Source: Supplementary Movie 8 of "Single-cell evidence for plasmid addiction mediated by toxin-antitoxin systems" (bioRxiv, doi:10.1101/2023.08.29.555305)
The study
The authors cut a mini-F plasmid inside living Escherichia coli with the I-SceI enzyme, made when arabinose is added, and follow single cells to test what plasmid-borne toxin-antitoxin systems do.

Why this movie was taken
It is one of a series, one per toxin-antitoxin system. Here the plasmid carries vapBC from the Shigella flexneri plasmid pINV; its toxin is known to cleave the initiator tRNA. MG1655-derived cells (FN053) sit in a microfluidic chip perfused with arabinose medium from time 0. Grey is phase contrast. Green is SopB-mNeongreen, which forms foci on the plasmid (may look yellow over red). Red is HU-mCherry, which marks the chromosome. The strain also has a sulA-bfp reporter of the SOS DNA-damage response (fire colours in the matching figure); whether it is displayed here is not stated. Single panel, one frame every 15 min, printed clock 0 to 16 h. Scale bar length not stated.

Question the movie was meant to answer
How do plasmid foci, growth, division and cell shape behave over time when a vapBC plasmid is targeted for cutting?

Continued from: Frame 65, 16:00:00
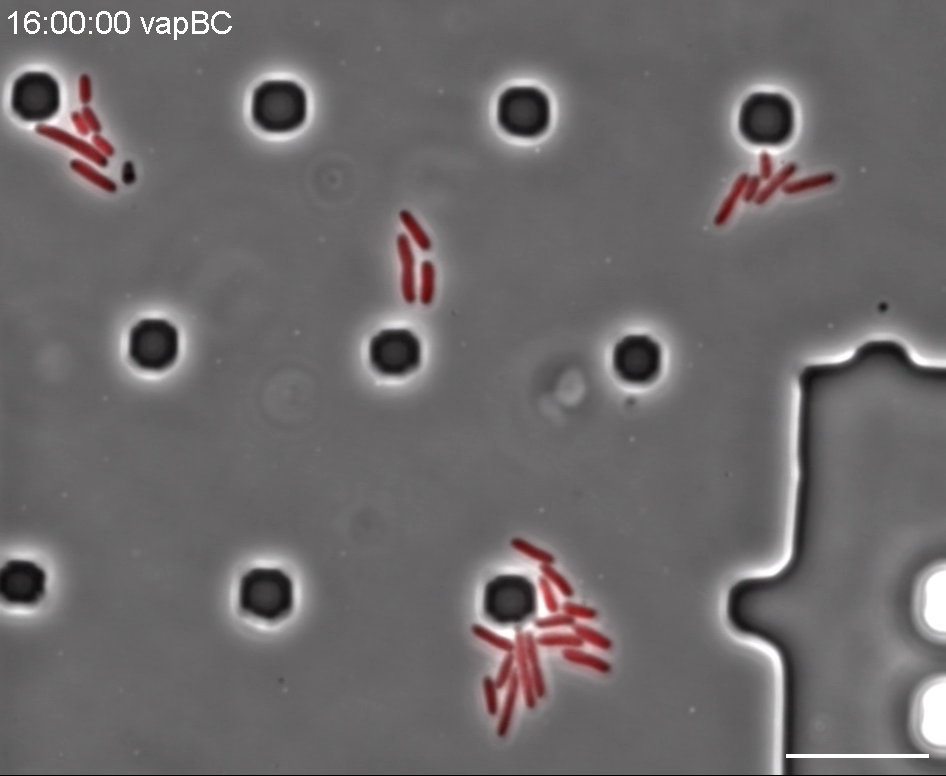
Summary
These E. coli carry a mini-F plasmid that SopA and SopB partition along the nucleoid, and the plasmid also encodes vapBC. At 0:00 about ten short rods mostly held two to four SopB foci. After arabinose induced I-SceI, most cells lost their foci between about 0:30 and 1:00, which fits cutting and degradation, while a few lost theirs later, between about 2:15 and 4:00. Cured cells kept growing and dividing at first: by 1:30 total cell area had doubled and there were about two dozen rods. Those cured early had nearly stopped by 3:30, while cells that still had foci grew on. The late losers also elongated after curing, and one divided around 3:30, but they had slowed by 7:00. From 9:00 to 16:00 just under thirty rods stood still, with no foci, filaments or lysis. The one probable death, a sudden loss of HU-mCherry just before 7:00, was in a stubby cell that never grew. The likely mechanism is that VapB, which Lon cleaves in enteric bacteria (PMC11796401), decayed without its gene, and free VapC cleaved initiator tRNA and blocked translation initiation. Neither VapB levels nor VapC activity was measured.

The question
The movie answers the descriptive question clearly. Foci disappear and do not return (0:00 against 5:00). Growth and division continue briefly, then stop (1:30, 3:30, 7:00), and the arrest lasts to the end (9:00, 13:00, 16:00). Cells remain rods of mixed lengths, without filamentation. One central cell stays constricted but joined.

The cause is well supported but indirect. The central sisters at 3:30 tie arrest to plasmid loss in shared medium, and in the study's empty-vector movie cells cured on a similar schedule keep dividing and cover most of the field by 7:00. The arrest therefore needs something this plasmid carries, most simply vapBC. The SOS reporter shows in some empty-vector cells and nothing comparable appears here, but whether it is displayed in this movie is not stated. Survival is untested: intact rods could be dormant or dead. The study's higBA movie shows what lysis would look like, with pale ghost cells by 16:00 that are absent here.

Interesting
1. Late-cured cells still lengthened after losing their foci, from nearly a third to roughly a doubling, while early-cured neighbours stood still. Residual VapB may set this delay. The delay is clear in about five cells, but its cause is a guess. Tagged VapB, or a lon mutant, would test this.

2. Dark poles without HU-mCherry appear by about 2:30, are prominent at 3:30–5:00 and become less distinct by 7:00–16:00. Similar poles appear in the study's phd-doc movie, whose toxin also blocks translation. The nucleoid may compact as translation falls and later relax, or HU may spread into the cytoplasm. I have low confidence in the later change, because the overall signal also dims. A DNA stain with fixed exposure, compared with a translation-initiation inhibitor such as kasugamycin, would separate these.

3. The central cell stalled in mid-constriction for about eleven hours, from 5:00 to the end. Translation loss may starve the septum of new protein. The stall is fairly clear but occurs in one cell, which may have already divided without separating. Labelled FtsZ, a membrane dye and photobleaching of one half would tell.

